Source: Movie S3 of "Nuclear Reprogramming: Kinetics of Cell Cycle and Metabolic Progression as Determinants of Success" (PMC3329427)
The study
The authors make mouse embryos by transferring cumulus cell nuclei into oocytes (NT), film them live in culture, and compare the timing of their cell divisions, and their later development, with control embryos fertilized by sperm injection (ICSI).

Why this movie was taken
It is the representative recording of NT embryos; a companion movie shows ICSI embryos. The caption counts six embryos; others are cut off by the frame edges. Until 45:48 the images are bright field (grey, 580/10 nm filter to limit light damage). After that they are confocal fluorescence of histone H2b-GFP (green), which marks chromatin, so nuclei and mitotic chromosomes; cell outlines are no longer shown. Fluorescence was taken as stacks of sections 5 µm apart; how they were combined for display is not stated. One time point every 20 min; the printed clock is hours:minutes after activation, 10:28 to 96:32. Culture in α-MEM at 37°C. No scale bar is given.

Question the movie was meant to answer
When do the cells of each cloned embryo divide, do the divisions look normal, and how far does each embryo develop by the end?

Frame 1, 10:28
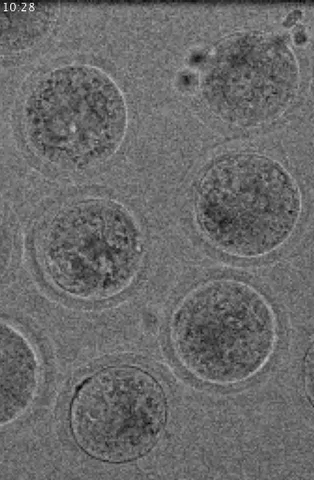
Each embryo here is still a single cell: an enucleated oocyte that received a cumulus cell nucleus and was then artificially activated. All six whole embryos show one round, undivided cytoplasm packed with granules and vesicles, inside a zona pellucida seen as a faint outer ring across the perivitelline space. The small dark bodies beside one embryo are probably leftover cumulus cells or debris.

In other mouse NT work, oocyte factors condense the donor chromosomes. After activation, nuclear envelopes re-form around them as pseudo-pronuclei, which replicate DNA before the first mitosis, usually well within the first day. At 10:28 these embryos are therefore probably in S phase or G2. I cannot confirm that, because no nucleus is clearly resolved in the granular cytoplasm and H2b-GFP is not yet being shown.

The ooplasm brings the stored mRNA, proteins and mitochondria that drive the first cycle, while the somatic genome must be reprogrammed to take over at the two-cell stage, when the mouse embryonic genome is mainly activated. No sperm contributes a genome or an activation signal. The movie tests whether this hybrid keeps time: when each cell cleaves, whether sister cells stay in step, whether chromosomes later segregate cleanly, and whether the embryo reaches a blastocyst.

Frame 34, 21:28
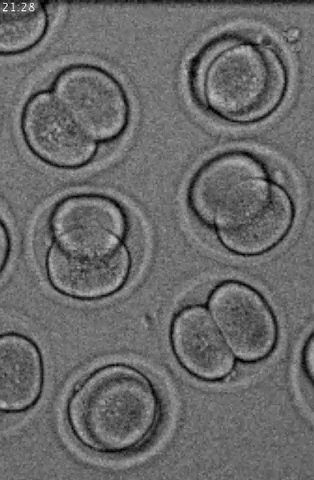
All six embryos complete first cleavage, so each reconstructed nucleus has driven a mitosis and cytokinesis on oocyte stores. They keep fairly close time: the middle-right embryo has two cells at 14:08, the upper-right and bottom by 14:28, the lower-right is cleaving at 15:08, the middle-left is in two at 15:28, and the upper-left furrows at 15:48 and is two-celled by 16:08. Cleavage therefore comes at about 14–16 h, which makes late S or G2 likely at 10:28.

An actomyosin ring probably cuts each furrow, and the cortex is restless while it does so. The upper-right embryo is ruffled at 14:08. The lower-right forms three lobes between 15:08 and 16:08, then settles into two cells, so the third was probably a cortical bulge that was drawn back in. The middle-left pushes out a small bleb beside its new cleavage plane at about 16:28–17:08, which is gone by 17:48. Whether chromosomes segregated evenly cannot be seen.

From about 17:48 the blastomeres stay smooth and undivided. In other mouse embryos this long two-cell interphase is when the main genome activation occurs, now the test for the donor nucleus.

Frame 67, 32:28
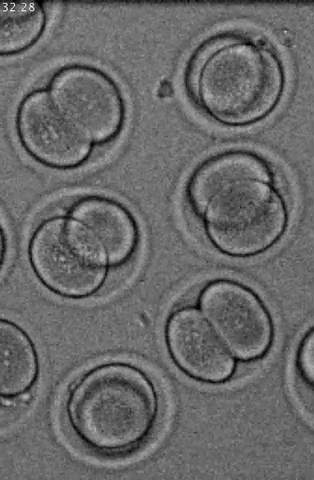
All six embryos stay at two cells throughout these 11 hours, so every blastomere is still in its long second interphase. The embryo that cleaved by 14:08 has now been two-celled for more than 18 h, the others for about 16–18 h. Because the second cycle in fertilized mouse embryos often lasts around 20 h, this is not yet evidence of arrest.

In those embryos DNA replication finishes early in this stage and a long G2 follows, while maternal mRNAs are destroyed and the embryo's own transcription rises. These blastomeres are probably in G2, relying increasingly on the donor genome, but bright field cannot show whether reprogramming has worked. The small bright spots in some cells could be nucleoli or vesicles.

The middle-left pair slowly turns inside its zona, mostly by about 27:08, without changing cell number. The blastomeres probably roll passively in the perivitelline space. The cells keep rounded outlines, with no sign of compaction.

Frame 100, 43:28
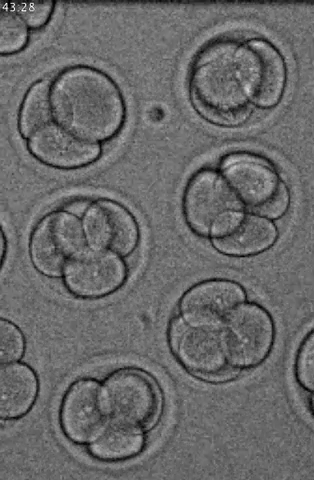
Every embryo now divides at least one of its two blastomeres, so donor-derived nuclei can drive a second cleavage. Blocking CDK9, and with it most embryonic transcription, stops fertilized mouse embryos at two cells (PMC3127986), so the donor genome is probably now supplying essential transcripts, though this does not show correct reprogramming.

The bottom embryo leads at 34:28 and its second blastomere follows at 37:48. The lower-right makes three cells at 35:28 and four at 36:28. The middle-left reaches three at 37:48 and about four by 39:48. The middle-right, the first seen at two cells, divides only at 40:48 and 41:28, a second cycle of nearly 27 h. Early first cleavage therefore does not predict an early second.

Two embryos split unevenly in time. The upper-left has two small cells, born at 40:28, beside one large sister. In the upper-right, one blastomere ruffles and divides at 35:48–36:08, while the other keeps the size of a two-cell blastomere to the end of the interval, so this embryo appears to have three cells. Both large sisters may be delayed or blocked. Brief three-cell stages are normal in the mouse, but these have lasted about 3 h and more than 7 h. Overlap makes some counts uncertain, and chromosome segregation remains hidden.

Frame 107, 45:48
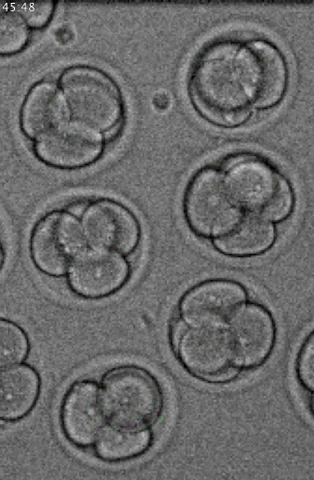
The upper-left embryo's lagging blastomere finally completes its second cleavage, so it was delayed, not blocked. A bright central spot, probably a nucleolus, is visible to 43:08 and gone by 43:28, as expected when a cell enters mitosis. The cell stays large and round through 44:08, and by 44:28 two smaller, overlapping outlines replace it and persist to 45:48. Cytokinesis thus takes about one 20-min interval, as in a normal division. The delay lay before it, probably in G2 or in entering mitosis: this cell's second cycle lasted about 28 h, well beyond the roughly 20 h typical of fertilized embryos. Its cause could be slow genome activation or a DNA-damage checkpoint, but bright field cannot distinguish them.

Five embryos now appear to be at about the four-cell stage, though overlap limits the counts. The upper-right is the exception: its large blastomere has not cleaved since 14:28, more than 31 h, so it may be arrested at its second cycle while its sister's daughters sit beside it. The other embryos show no clear new cleavage, so their cells are probably in third interphase; in fertilized embryos this lasts roughly half a day, so the earliest dividers may soon cleave again. Blastomeres remain rounded and uncompacted. Whether these divisions shared chromosomes equally is the next question for H2b-GFP.

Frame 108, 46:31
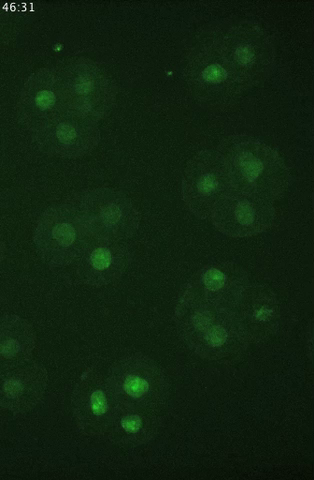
Chromatin is now visible through H2b-GFP, and most blastomeres are in third interphase: their nuclei are mostly round or oval and smooth-edged, each within a faint cytoplasmic haze that probably reflects unincorporated H2b-GFP or autofluorescence. This supports the earlier reading.

The lower-right embryo is the exception. One blastomere carries a small, jagged, star-like chromatin mass, while its other three visible nuclei stay rounded. This cell has probably condensed its chromosomes for prometaphase or metaphase of its third mitosis, roughly 11 h after the embryo began its second cleavages, so its cells remain out of step. A fragmenting nucleus could look similar; separating sister chromatids would settle it.

The bottom embryo, first to begin second cleavage, has bright, coarsely textured but still smooth-edged nuclei, so they are more likely in interphase than in mitosis; depth and H2b-GFP content also affect brightness. One of them is lobed, probably two nuclei of stacked cells overlapping in projection, which would account for its fourth cell. The upper-right embryo shows only two nuclei, although three cells could be made out in bright field: its brighter nucleus lies in the large undivided blastomere, and one small cell has no nucleus that can be seen. Depth could still hide one, so this does not yet show chromatin loss.

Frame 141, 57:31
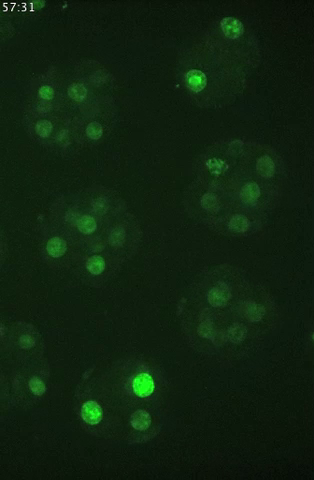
Four of the six embryos carry out their third round of mitoses, one cell at a time. In the lower-right embryo the jagged chromatin was mitotic: a second blastomere condenses beside it at 47:31, and at 48:31 both yield paired compact masses, separated sister sets. The first cell had stayed condensed for at least 100 min, whereas the middle-left cell that condenses at 49:31 separates its sets by 50:11. The upper-left has two condensed cells at 53:51 and its last divides by 56:51. The middle-right divides cell by cell from 48:31 to about 55:11, and the condensed nucleus at 57:31 probably belongs to a daughter of its first divider, so a fourth round begins there after about 8 h. Separated sets at 51:11 in the lower-right and a flat metaphase plate at 54:31 in the middle-right look normal, but depth prevents exact counts or ruling out missegregation.

The bottom and upper-right embryos do not divide. The bottom embryo led second cleavage, yet its three clear nuclei only enlarge and brighten, the brightest at least doubling its H2b-GFP signal. The upper-right embryo still shows just two nuclei, which makes an anucleate cell more plausible; by about 54:51 the one in its large blastomere has drawn chromatin into a rim and a bright centre. Both embryos are delayed or arrested in interphase, perhaps by a DNA-damage checkpoint or failed reprogramming, while H2b-GFP accumulates undiluted by division.

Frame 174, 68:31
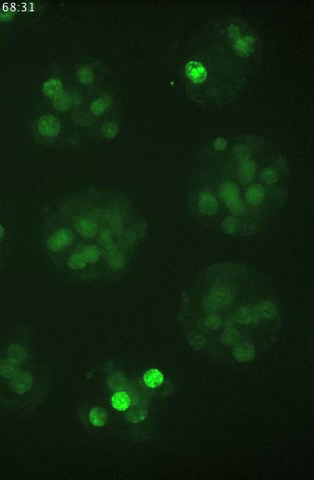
Four embryos go on to probable 8-to-16-cell divisions, still cell by cell. The middle-right starts earliest, with a metaphase plate at 57:51, but the middle-left finishes most of its round first: jagged chromatin appears at 58:31–59:31, roughly 10 h after its previous mitoses, and many small nuclei are present by 62:51. The lower-right condenses cells from 59:51 and separates several sister pairs by 64:51. The upper-left comes last, from 63:51, with several compact sister masses at 66:31. Nuclei crowd together in the middle-left embryo by 66:51, perhaps as it compacts, but cell borders are unseen.

The two lagging embryos enter mitosis at last, so they were delayed, not permanently stopped. In the bottom embryo the brightest nucleus condenses at 58:51–59:31 and separates by 59:51; a second bright nucleus follows, separating by 60:31. By 61:11 two bright nuclei have become four smaller ones, and a dim nucleus behind them stays in interphase, evidence that the earlier lobed signal was two overlapping cells.

In the upper-right embryo, the small cell's nucleus condenses at 59:11 into chromosomes that stay scattered to 60:11, passes through irregular clumps at 60:31, and re-forms as a clustered, lobed mass that persists. This suggests failed segregation or mitotic slippage, probably producing micronuclei and aneuploidy. The large cell's nucleus never divides, consistent with arrest.

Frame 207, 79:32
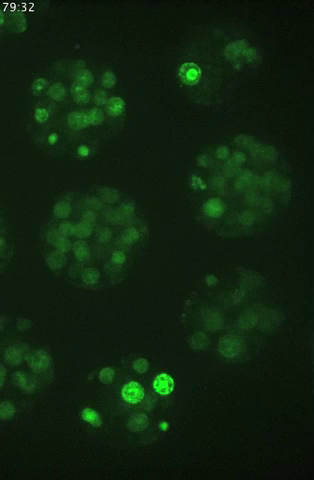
Three embryos keep cycling into the morula range: the upper-left, middle-left and middle-right each gain nuclei, reaching roughly 15 to 20 or more visible ones. Their cells still divide out of step, with a metaphase plate at 72:11 in the middle-left that separates cleanly by 72:31. Not all upper-left mitoses succeed: one cell condenses at 75:31, stays condensed for more than 3.5 h and returns as a single round nucleus at 79:32, probably mitotic slippage. A neighbour has been condensed since 77:11.

The lower-right embryo falls behind. It still separates a pair of chromosome sets at 79:12, but it shows only about eight dim nuclei, though some may be hidden by depth.

The bottom embryo now shows overt segregation errors. One dimmer nucleus condenses at 77:11 and is pulled into two masses joined by a thin thread at 78:32, an anaphase bridge, before forming two nuclei. Another condenses at 77:51, makes two touching masses at 79:12 and returns as one elongated nucleus, so its separation fails. The two brightest nuclei only enlarge. A compact body present from 75:31 could be pyknotic or stalled mitotic chromatin. In other cloned mouse embryos, abnormal segregation at early divisions exceeds that of ICSI embryos with one common activation protocol (PMC3813513).

The upper-right embryo never divides. Its intact nucleus keeps its rim and central ball of chromatin, perhaps around a nucleolus, and its signal has more than doubled since 46:31, suggesting lasting arrest.

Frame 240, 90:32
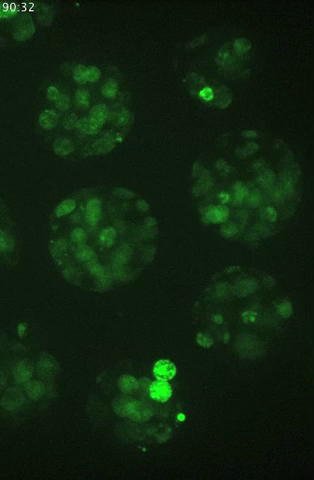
The middle-left and middle-right embryos are probably beginning blastocyst formation while still cycling. In the middle-right, bright overlapping chromatin condenses at 82:12 and resolves into four compact masses by 82:52, two bright and two dimmer, which round up into nuclei by 84:52. Two neighbouring cells dividing together fit best, though one tetraploid cell with a multipolar spindle could look similar. By 90:32 some outer nuclei in both embryos look elongated, with darker spaces inside, as if outer cells are flattening into trophectoderm. H2b-GFP cannot confirm a fluid cavity. Small bright fragments also appear in the middle-left from about 82:32, perhaps micronuclei or a dying cell. The lower-right embryo has dark gaps and elongated peripheral nuclei, but few nuclei and some very small ones.

The upper-left still completes a division, a plate at 81:52 giving two masses at 82:12. Its other condensed cell, however, stays compact until 85:32 and re-forms as one granular nucleus by 86:12, after more than 8 h. That argues against pyknosis and for mitotic slippage.

The bottom embryo repeats this: a very bright nucleus condenses from 80:12 to 82:12, returns as a single smooth nucleus by 82:52 and becomes granular, probably with extra chromosome sets. The nearby compact body never decondenses, favouring pyknosis.

In the upper-right embryo, the arrested nucleus collapses between 82:32 and 84:52, while the other cell's lobed chromatin hollows into a ring at 80:12 and then stretches, suggesting degeneration.

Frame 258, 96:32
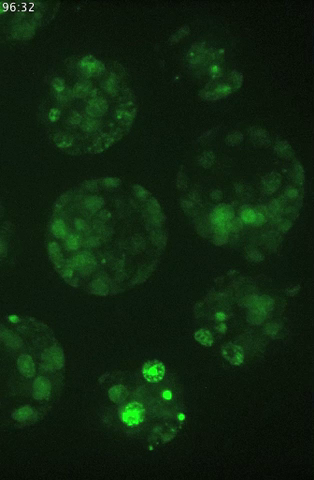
The middle-left and middle-right embryos become blastocysts. Their nuclei become confined to a thin peripheral layer and a crowded cluster on one side, around a nucleus-poor space that is recognisable from about 92:32 in the middle-left and 93:32 in the middle-right. The middle-left widens by nearly a fifth between 90:32 and 95:32. Outer cells have probably sealed into trophectoderm and are pumping ions so that water follows; the clusters probably contain inner cell mass, though no lineage marker shows this. Between 95:32 and 95:52 the middle-left shrinks abruptly by about 8% in diameter and then partly re-expands, probably a transient leak of cavity fluid, as in the collapses other mouse blastocysts undergo (PMC12043133). It also still divides, with a metaphase-like plate at 92:32 and separated compact masses nearby at 93:32. A small nucleated bud bulges from the middle-right from 93:52, perhaps through the zona hole left by nuclear transfer.

The other four do not expand. The upper-left stays a morula-like ball with increasingly clumped chromatin. The lower-right separates one more pair of chromosome sets at 90:52, but its dark gaps never enlarge into a clear cavity. In the bottom embryo, one very bright nucleus smooths at 91:32 and shrinks to a lasting dense ball by 92:32, probably pyknosis; another becomes coarsely clumped. The upper-right's remaining signal fragments without division. Six embryos that all passed first cleavage end with very unequal development.

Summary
Oocyte stores support the first cycle of each cloned embryo; the transferred cumulus genome must then take over, and further development requires accurate chromosome segregation. All six embryos cleave to two cells between 14:08 and 16:08 and stay there for a long interphase. They divide again from 34:28 to 44:28, with sister blastomeres often out of step, and one upper-right blastomere never cleaves. Passing two cells suggests that the donor genome is supplying essential transcripts.

H2b-GFP, shown from 46:31, reveals diverging fates. Four embryos make a third round of mitoses by about 57:31; the bottom embryo divides late, at 59:51–60:31. In the upper-right embryo, one nucleus condenses at 59:11 but re-forms as a lobed mass, and the other collapses by 84:52. The upper-left, middle-left and middle-right embryos reach the morula range by 79:32. The middle-left and middle-right form cavities from about 92:32 and 93:32, probably as trophectoderm pumps ions and water follows; the middle-left briefly collapses at 95:52. The other four form no clear cavity.

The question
The movie answers partly. First cleavages occur at 14–16 h and second cleavages around 34–44 h; later divisions spread across many hours, within and between embryos. Some chromosome separations look normal, as in the middle-left embryo at 72:11–72:31. Others do not: the upper-right's scattered chromosomes at 59:31 become a lobed mass, the bottom embryo forms an anaphase bridge at 78:32, and condensed cells in the bottom and upper-left embryos return as single nuclei. At 96:32 two embryos are blastocysts, the upper-left is morula-like, the lower-right has few nuclei, and the bottom and upper-right are failing. Bright field hides early segregation and depth limits counts. In the companion ICSI recording the most advanced embryo has about eight cells at 45:48 and is an expanded blastocyst by 90:32, ahead of every clone here, but other ICSI embryos lag too, so two recordings cannot establish a difference.

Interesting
First, the middle-right embryo has a second cycle of nearly 27 h yet becomes a blastocyst, whereas the bottom embryo, first into second cleavage, fails. Speed at this stage may matter less than genome integrity. The observation is firm, the inference weak with six embryos; in mouse IVF embryos early segregation errors lower the chance of a blastocyst but are not always fatal (PMC6972754). Tracking many embryos with H2b-GFP from the one-cell stage would test it.

Second, some cells condense for hours and then return as one nucleus: about 2 h in the bottom embryo, and more than 3.5 h and 8 h in two upper-left cells. This suggests mitotic slippage and polyploidy. I am moderately confident, although a hidden sister set could mislead. Weak surveillance is plausible, since two-cell mouse embryos proceed to anaphase despite low doses of spindle poison (PMC10965688). Single-cell DNA sequencing, chromosome FISH and spindle imaging could distinguish these.

Third, the upper-right embryo's undivided nucleus, in a blastomere that stopped at the two-cell stage, gathers chromatin into a rim and central ball from about 54:51, nearly 30 h before collapsing. This could reflect chromatin reorganising around a nucleolus in lasting arrest, or slow death. The pattern is clear, the cause a guess. Staining for nucleolar proteins, γH2AX, heterochromatin marks and active caspase would help separate these possibilities.

